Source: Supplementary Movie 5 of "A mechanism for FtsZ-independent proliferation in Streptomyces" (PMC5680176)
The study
The authors delete ftsZ, the gene for the tubulin-like protein that directs division in most bacteria, in Streptomyces venezuelae, a bacterium that grows as branching filaments (hyphae) extending from their tips. They film mutant and wild-type mycelium during growth and after damage.

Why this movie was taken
It is one of the time-lapse recordings of the ftsZ-null mutant in a home-made microfluidic device. Mechanically fragmented mutant mycelium was loaded and grown in GYM medium with 0.5 µg/ml FM4-64, a fluorescent membrane dye. Only the FM4-64 channel is shown, as a single greyscale panel; brighter means more dye signal. Hyphae are partly confined in agarose channels about 1 µm wide, which are not themselves visible in fluorescence, but branches can escape into the space between agar and glass. Images were taken every 15 min; the file has 69 frames, played at 7 frames per second. No clock or scale bar is visible in the frames supplied.

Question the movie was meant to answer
How do the stained membranes of the mutant mycelium look and change over time, and does the mycelium behave as one compartment or as several?

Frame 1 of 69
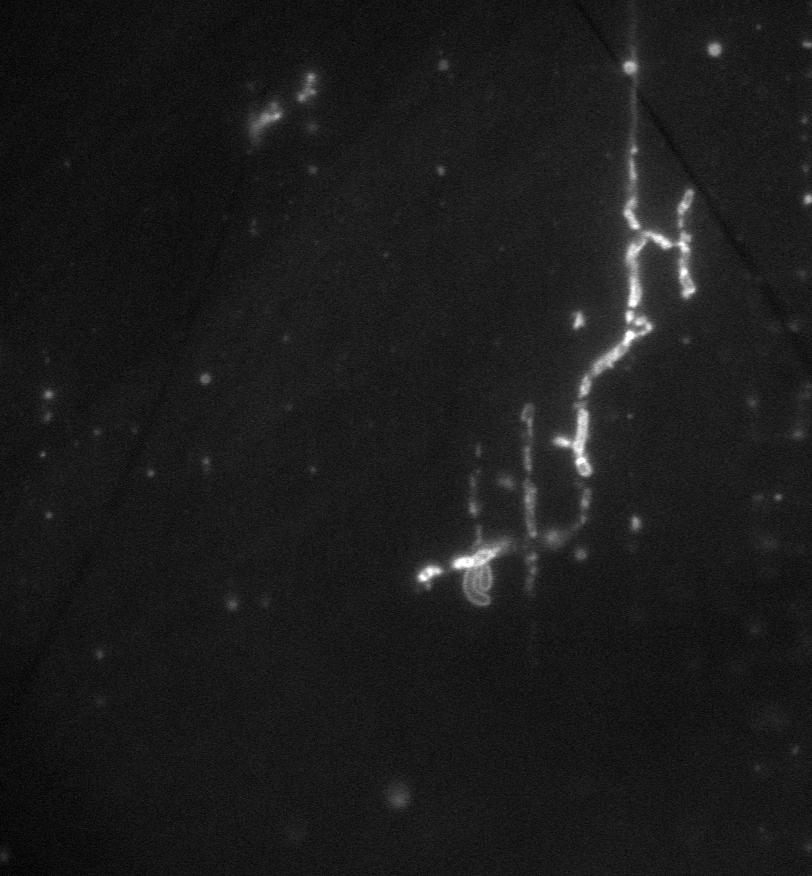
Streptomyces hyphae elongate at their tips, where the DivIVA-centred growth machinery directs new wall synthesis, and they form branches by setting up new tips along older walls. In the wild type, FtsZ rings guide occasional cross-walls that divide a hypha into long compartments, so a puncture costs only part of the mycelium. This mutant lacks those walls, so damage might drain all of it. Membranes alone could still help: in an ftsZ deletion of the related S. coelicolor, cross-membranes without wall partition the hyphae (PMC4909990). The experiment asks whether fragmented mycelium of this kind can seal off living parts and regrow. FM4-64 inserts into membranes, so it should outline hyphae and reveal any membrane spanning their width.

The mycelium starts in a mixed state. The long branched hypha stains intensely but unevenly, in bright stretches and knots separated by dim gaps, which suggests disrupted or aggregated membrane, probably from shearing. By contrast, two short parallel limbs beside the lower bright fragment have fine, continuous membrane outlines around dark interiors, as expected of intact cells. The longer limb curls under the shorter one, and each seems to have its own rounded end, so both are good candidates for regrowth. Fainter straight hyphae, probably confined in channels, look patchy. The gaps could be breaks, membrane partitions or stretches out of focus, so one still cannot establish compartments, and growth is not yet demonstrated.

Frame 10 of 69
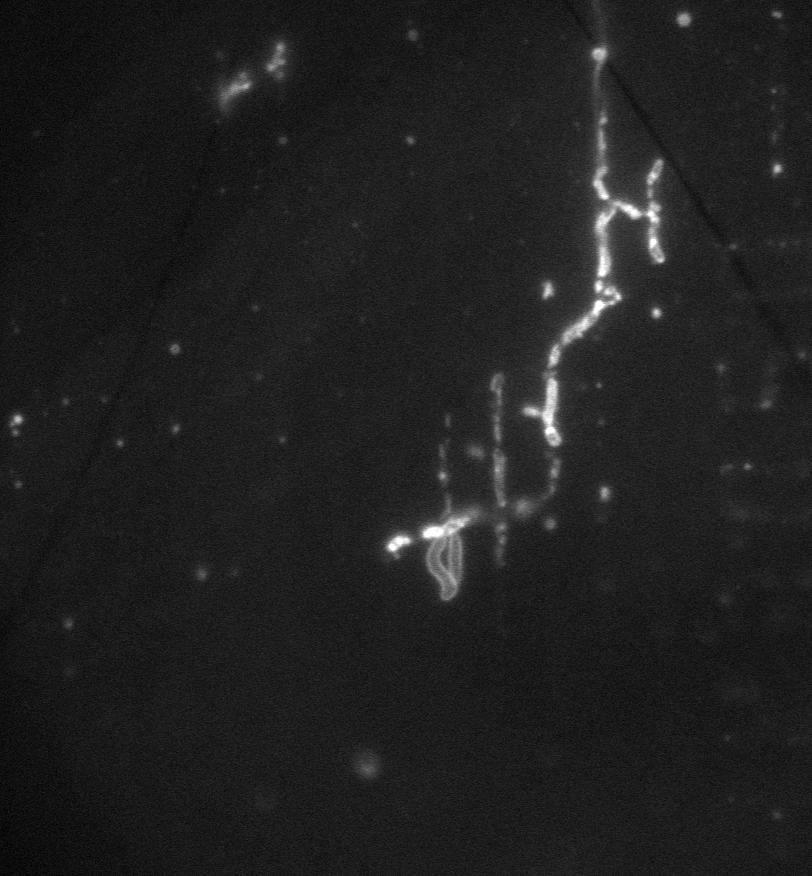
The two intact limbs are alive and growing at their tips. Over about 2¼ hours the longer limb's rounded end advances steadily while the shorter limb catches up beside it, so the pair reaches more than half again as far from the bright fragment. The longer limb first points under the shorter one and later turns outward as their ends meet, probably because the two growing hyphae touch and deflect each other. Tip growth implies maintained turgor and continued wall synthesis, and two tips growing from the start mean the fragment kept or rebuilt at least two growth sites. Their outlines stay smooth around a dark lumen, with no clear crosswise membrane.

The long branched hypha and the faint channel hyphae keep nearly the same knots and gaps, apart from small shifts of loose material at the long hypha's upper end, so they are probably dead or inactive. Growing limbs next to inert hyphae suggest that they are sealed off, if all were once continuous, but the bases of the limbs are hidden beneath the bright fragment. Single versus multiple compartments therefore remains unresolved.

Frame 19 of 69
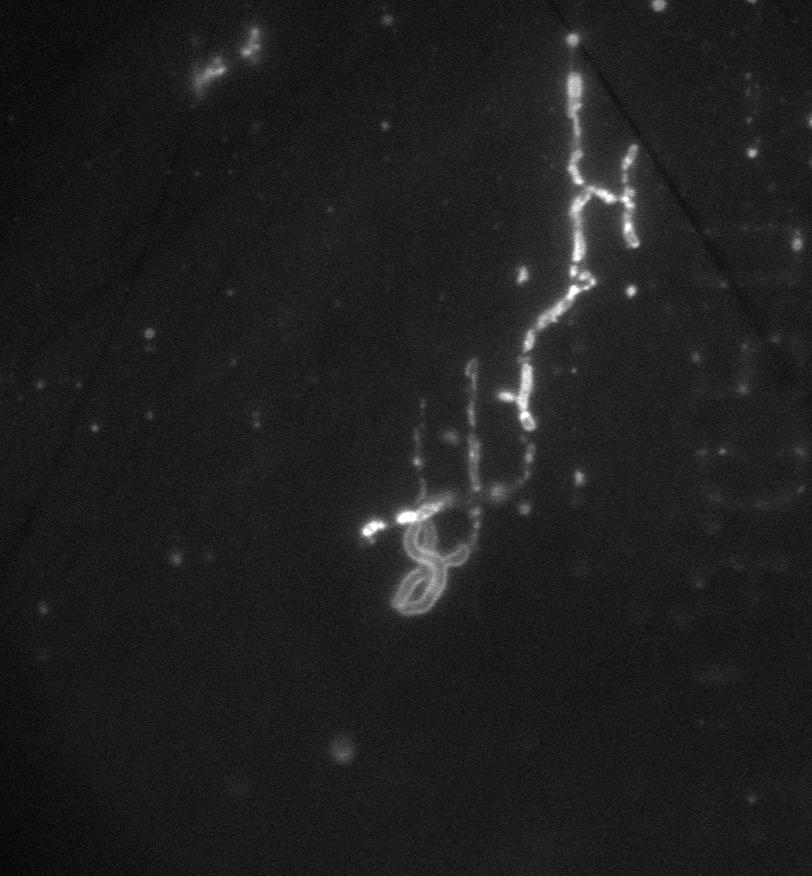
The surviving hyphae have kept growing and have opened a third growth site. A rounded bump appeared on the outer side of the right-hand limb's bend about an hour into this 2¼-hour interval, then extended into a short, blunt-tipped branch that now reaches the faint channel hypha. Both original ends lay together on the far side at that time, so this is a new lateral tip, presumably set up by the DivIVA-based growth machinery, rather than an old tip freed from the tangle. Meanwhile the two limbs crossed over each other and their ends grew on side by side, which makes them look like a closed figure of eight. FM4-64 still traces smooth outlines with no convincing cross-wall; where limbs overlap, crossing membranes could mimic or hide one.

The long branched hypha remains mostly unchanged, but its upper end is not static. Within one 15-minute interval a bright, sharply bounded stretch replaced dim staining there, and later it slid outward along the same line. Material that moves as a block without growing at a tip is probably loose membrane condensing in the channel rather than living hypha.

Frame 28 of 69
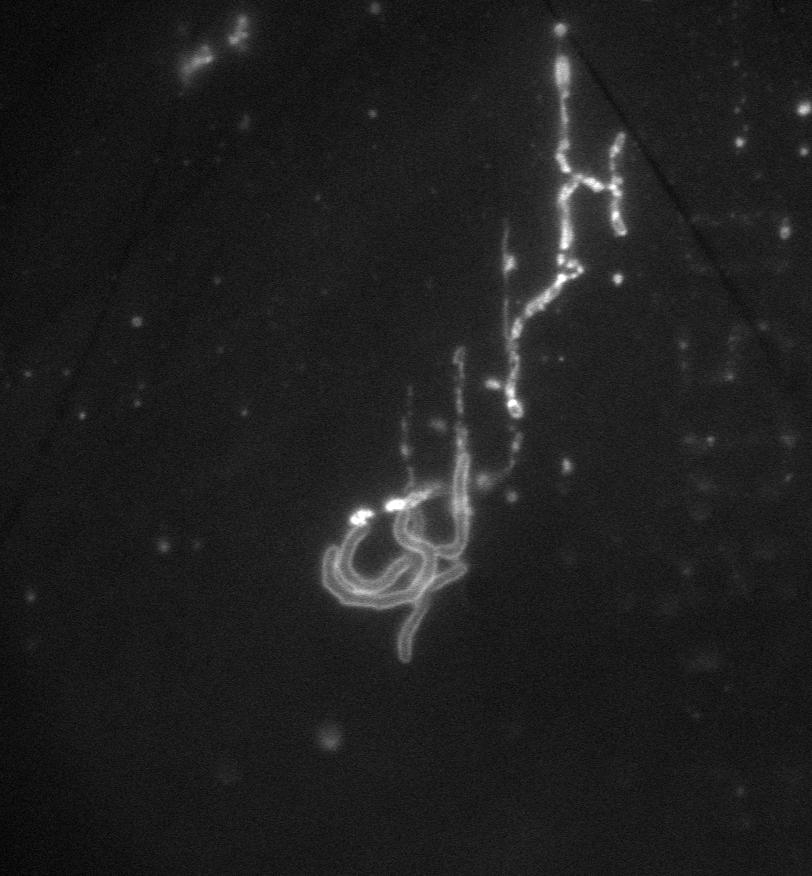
The surviving hyphae have become a branching mycelium, with several tips growing at once on apparently connected hyphae. The earlier side branch turned into the path of the faint channel hypha and advanced steadily along it. The old remnant stayed in place, so the branch is growing past or over it rather than pushing it. The two original limbs came apart on their far side and now grow as separate hyphae with rounded ends, one reaching the bright fragment. In roughly the last hour, a new branch emerged from the coil's lower side and a short one pointed sideways.

No convincing cross-wall interrupts the smooth membrane outlines. In wild-type hyphae from the same study FM4-64 shows cross-walls as bright bars spanning the hypha, so walls like those would probably be recognised here wherever hyphae do not overlap. Their absence is consistent with shared cytoplasm, though membranes alone cannot prove it.

In the long damaged hypha, a bright stretch near the lower end broke into dim patches within 30 minutes, as a thin thread appeared beside it. The thread's visible length fluctuates, so it is probably loose membranous material rather than a growing tip.

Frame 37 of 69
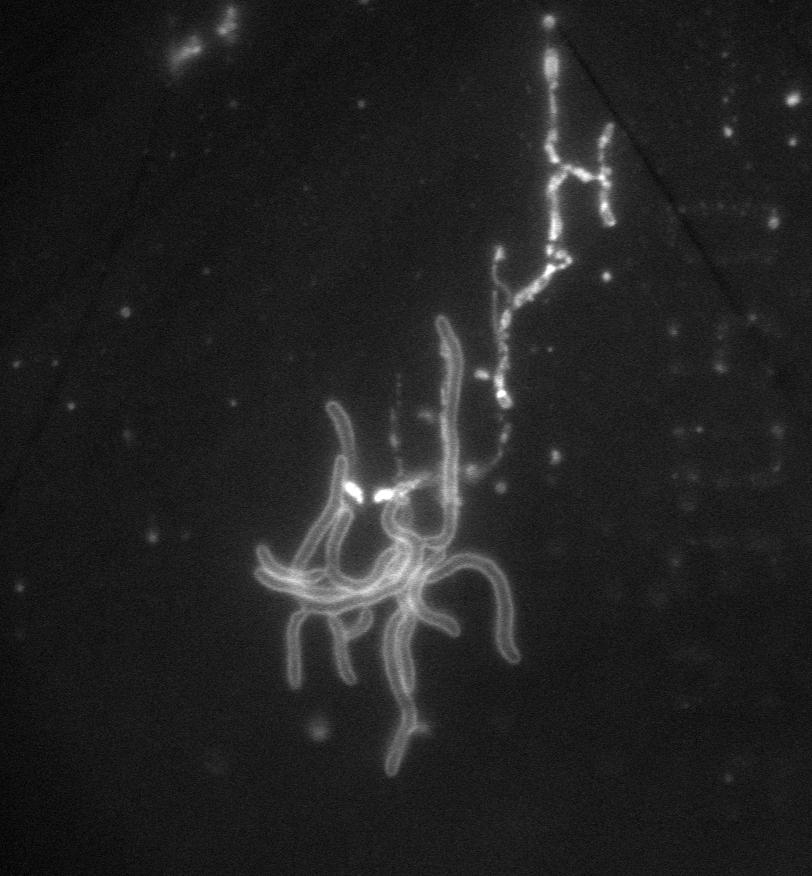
The surviving mycelium has shifted from lengthening to rapid branching: roughly five visible growing ends became about a dozen in 2¼ hours. The older tips advanced at broadly similar pace while two small buds appeared on the coil's outer wall about 45 minutes in and lengthened into branches; more followed near the coil's base and on the long lower hypha. Multiplying tips lets total growth accelerate without any tip speeding up, and probably reflects new DivIVA foci along older walls, although DivIVA is not imaged.

The channel branch passed the end of the old remnant, whose scraps remain along its flank. Another tip passed the bright fragment, which later rotated, so that fragment was no lasting barrier.

Branches stay outlined and open to their parents where junctions are clear, with no convincing cross-wall, supporting branching without division; overlaps still limit this. The damaged hypha produced no branches, and its loose thread folded back, strengthening the debris interpretation.

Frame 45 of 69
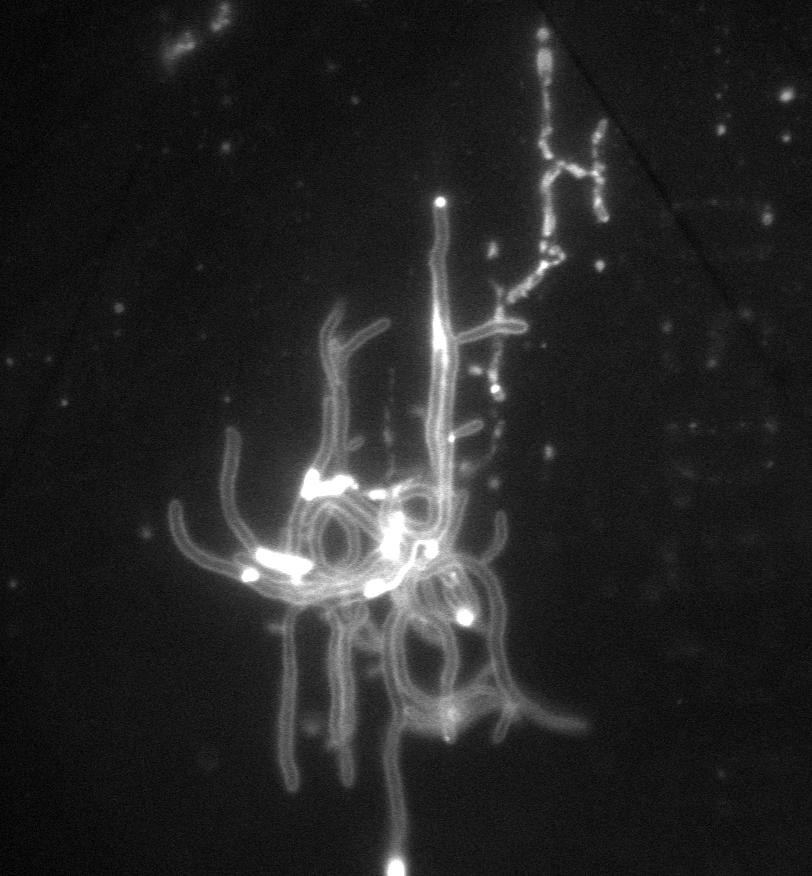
The mycelium has abruptly stopped growing, probably because it lost turgor. Until 15 minutes ago it behaved as before: the leading channel tip advanced by more than a hyphal width per interval, laterals emerged from older hyphae, and one reached the dead hypha. Then, within one interval, FM4-64 flared at widely separated places: the leading tip, a stretch behind it, several parts of the coil and the long lower hypha. The old remnant did not brighten, so this is not a general signal increase. Membrane has probably collapsed or torn in places and exposed more surface to the dye.

Tips without bright patches also stopped, on left-hand, upper and lower branches alike. The leading tip even drew back slightly, and hyphae became about 7% narrower, as an elastic wall would when pressure falls. Such a simultaneous arrest fits pressure lost through one connected cytoplasm, the strongest support so far for a single compartment. A stress on the whole device is less likely, because another mutant mycelium, apparently in the same run, was still extending all its tips. Something acting only here could still mimic it, and no rupture site is visible.

Pressure loss is not yet emptying: bright-field images of this mycelium still show every hypha dark and dense.

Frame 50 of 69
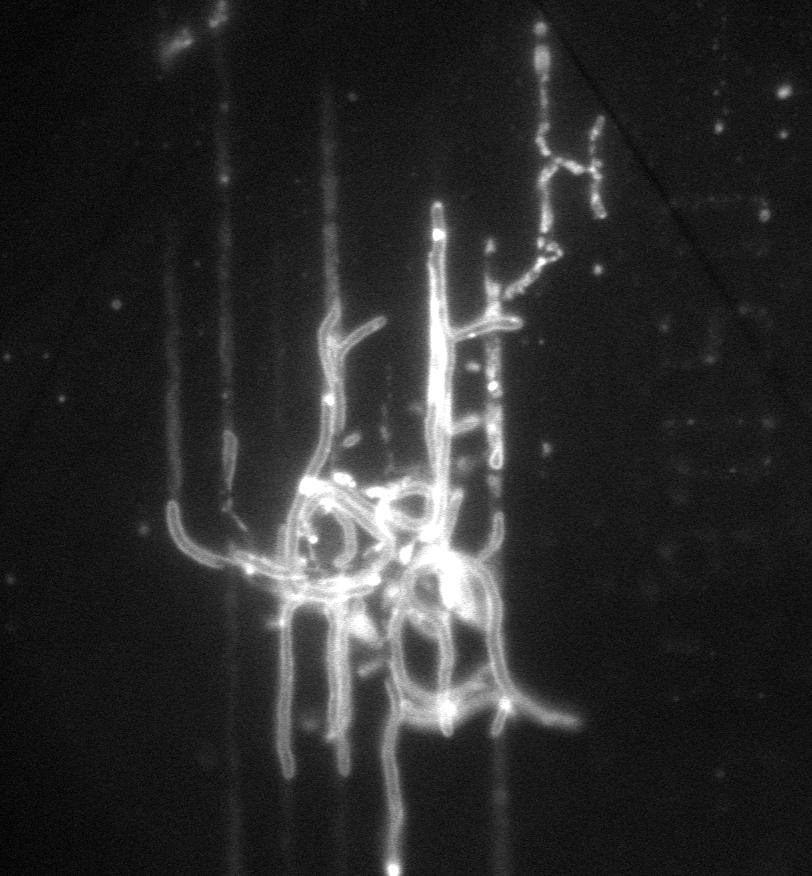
The mycelium has stayed arrested for 75 minutes and is now losing its membranes, which makes death more likely than a pause. No tip advanced on any branch. Within 15 minutes most of the first FM4-64 flare shrank to small granules, but the bright stretch in the leading channel hypha persisted and lengthened.

Stained material also began to escape. Within 15 minutes it appeared in the channel of the old damaged hypha, beside the side branch that had grown across it. Within 30 it fanned out from the end of a second side branch reaching the same channel, and then filled a growing length of it with blobs and a closed vesicle. These branch ends are therefore probable leak sites, although the leaks were seen only after growth had stopped.

After about an hour the coil flared again, outlines brightened widely, several hyphae narrowed further, and faint streaks began to spread along other channels. In the last 15 minutes the membrane of one left-hand branch collapsed into a short spindle and thread, and the coil's inner loop became beaded. In bright-field that same branch is still a full-width dark cylinder, so its membrane failed before its dense contents left. Streaks lengthened abruptly beyond several tips, too fast for tip growth, so they are probably spilled membrane.

Shared arrest still favours one compartment. Uneven membrane breakdown does not prove partitions, since membranes can fail locally after pressure is lost.

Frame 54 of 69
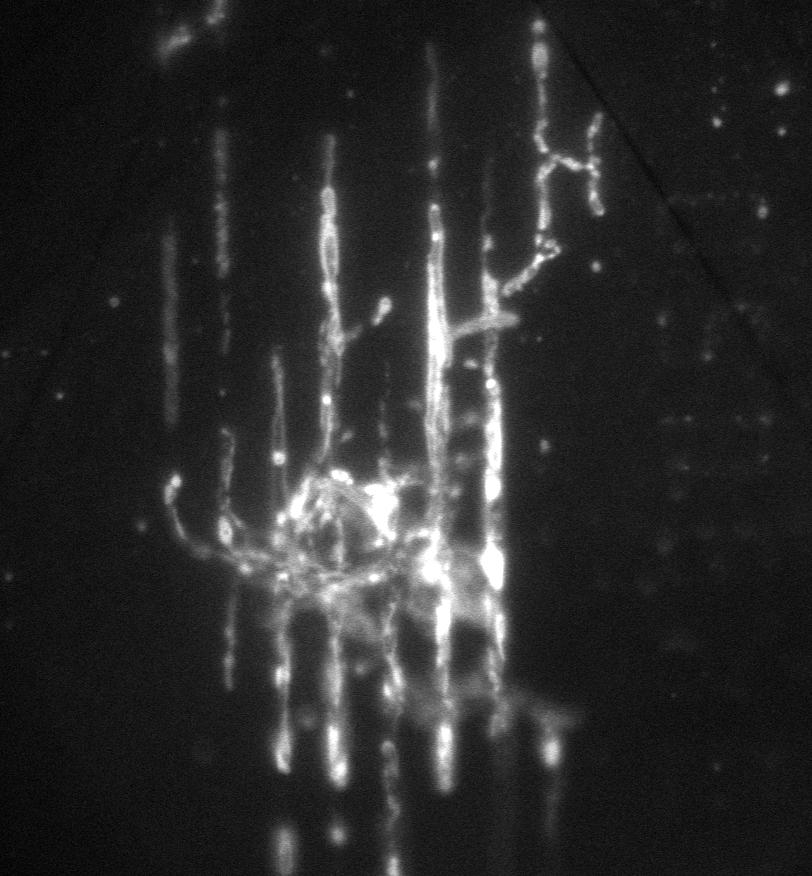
The mycelium is disintegrating over this hour, so the shutdown is death rather than a pause. The coil's inner loop and part of the long lower hypha lost their membrane outlines within about 15 minutes. Within 30 the left-hand arc and several lower branches lost their smooth FM4-64 outlines, and by the end beads, threads and bright plugs had replaced most of the network. The leading channel hypha held its outline longest.

Dense contents leave later and branch by branch. Bright-field images show all hyphae still dark half an hour into this interval; by its end one lower-left branch is pale and the coil and upper branches are fading, while the left-hand arms and the right-hand bend stay dark. The emptied branches and fading curves keep their shape and course. The wall is therefore probably still standing, and membrane has left it or condensed inside it rather than spreading because the wall dissolved. Stained material meanwhile fills straight channel paths, including the one beside the right-hand bend, where streaks that brighten, break up or shorten fit spilled membrane, not tip growth.

No smooth segment has visibly sealed off and resumed growth. Near-total loss fits one connected compartment. The staggered emptying does not refute it, since gel-like contents could leak locally at different times, but it leaves room for partial barriers.

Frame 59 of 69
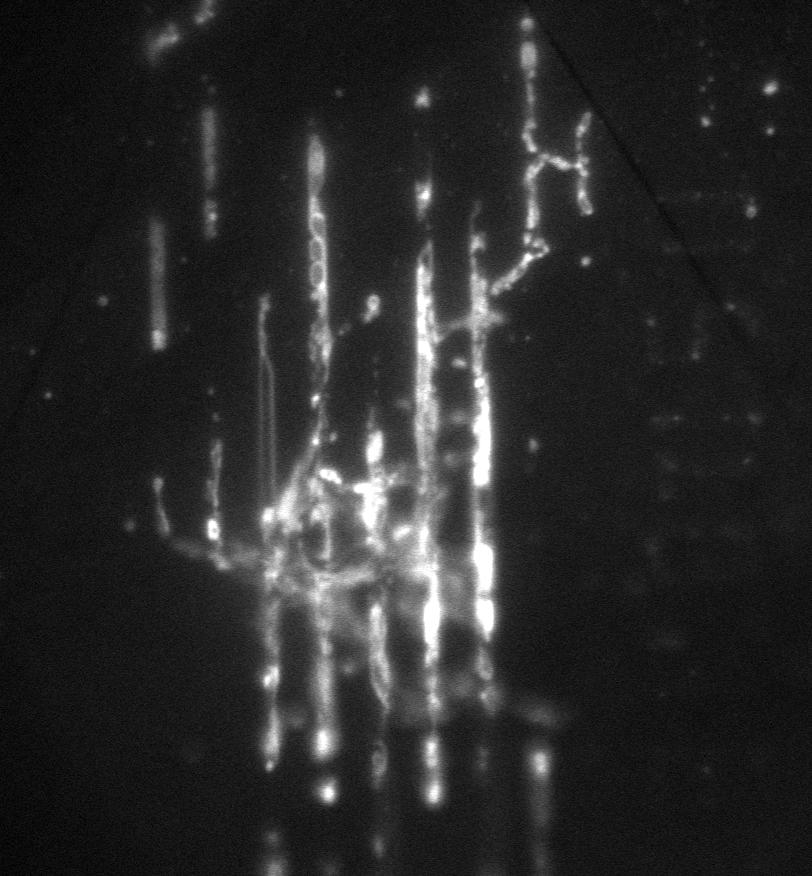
The mycelium shows no recovery; its last contents drain and its membranes rearrange as lifeless material. Over these 75 minutes no tip advances steadily. In bright-field the remaining dark hyphae turn pale within the first half hour, leaving ghosts that keep the curved course of each branch, so the walls have probably outlasted both contents and membrane. In FM4-64 those curved hyphae fade further, including the middle of the left-hand arc.

Inside the channels, FM4-64-stained membrane is reorganising into tubes and vesicles. In the channel above the coil, one elongated loop pinches stepwise into a short chain of rings. This resembles the pearling of lipid tubes, probably as membrane no longer held against its wall rounds up, so these apparent partitions are not cross-walls. In the leading channel, the forward thread briefly swells into a closed outline, then condenses into two isolated plugs within about half an hour.

Left of the coil, a thin streak jumped forward within 15 minutes and acquired smooth paired outlines. Its front then stalled and switched between wide and narrow, unlike tip growth. Spilled membrane can therefore form paired outlines that resemble a hypha. The old dead hypha barely changes, its membrane probably long since settled.

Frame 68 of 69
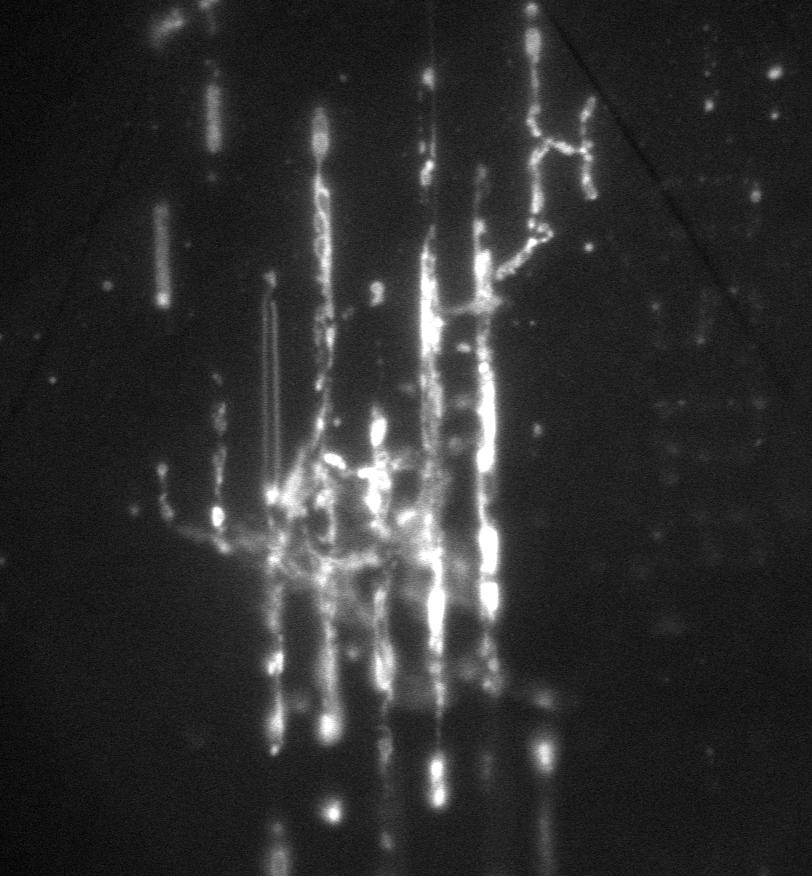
The mycelium is dead by every sign available: over these 2¼ hours no hypha resumes tip growth or branches, and only loose membrane keeps rearranging. Left of the coil, the front of the FM4-64-lined tube repeatedly switches between filling its channel and narrowing, without lasting advance. Near the end it pulls out a small blob that is joined by a narrow neck in one frame, back at a blunt cap soon after, and apart again beyond the tube now. A soft membrane tube could do this back-and-forth, and a wall-building tip could not, which strengthens the case against growth. In the channel above the coil, the chain of rings loses its regularity, probably through fusion or collapse. The thread further left breaks into beads, and streaks beyond the mycelium shorten. Below the coil, plugs slide away from the network, so they are loose material rather than cross-walls.

No segment survived as a sealed compartment. Together with the earlier simultaneous arrest, this favours one connected cytoplasm that lost its pressure as a whole, although its dense contents drained branch by branch. The trigger remains unseen. The old damaged hypha is essentially unchanged.

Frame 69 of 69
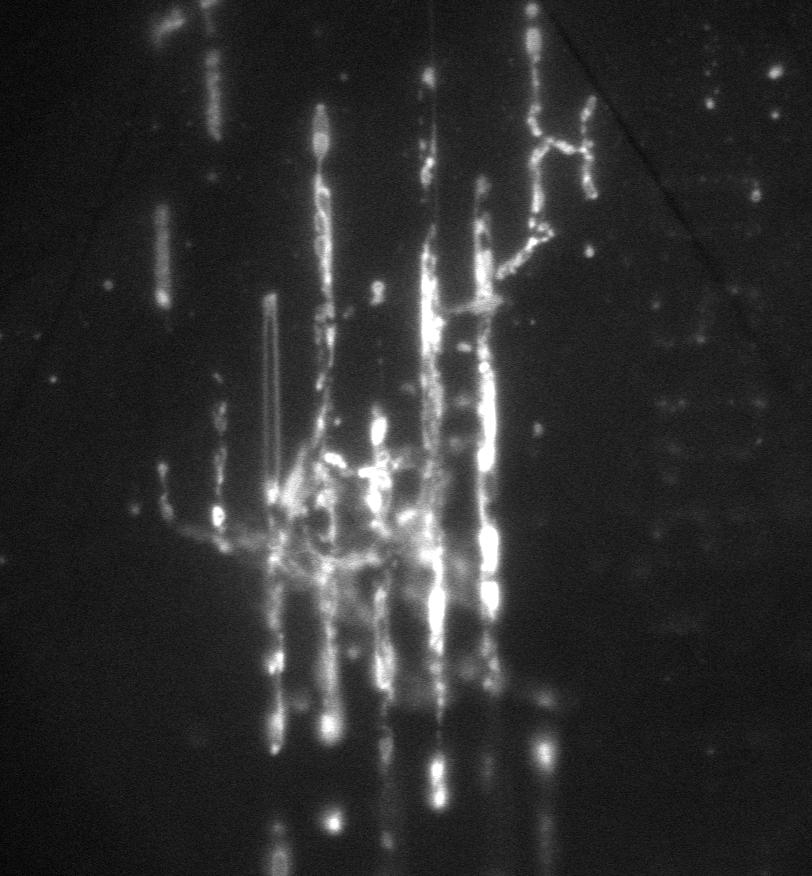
The mycelium stays dead through this last 15-minute interval, with only loose membrane moving. Left of the coil, the blob beyond the FM4-64-lined tube is gone and the tube's end has become a brighter, blunt cap slightly nearer the coil than the blob had been. The blob was probably drawn back and fused, as this tube's front has moved in and out before. A detached streak near the upper left slid outward and lengthened, and a plug below the coil drifted further away; neither behaves like a growing tip. The beaded dead hypha is unchanged.

Overall, this mutant mycelium grew and branched without any convincing cross-wall, then stopped everywhere within one interval and disintegrated without a surviving segment. That is best explained by one connected cytoplasm with no barrier able to contain damage. In a wild-type recording from the same study, a similar FM4-64 flare ends sharply at a cross-wall and hyphae beyond it keep their outlines, which is the containment missing here. Membrane dye alone cannot prove continuity. A stress on the whole device is unlikely, because another mutant mycelium, apparently in the same run, stopped about 1½ hours later, but a local stress is not excluded.

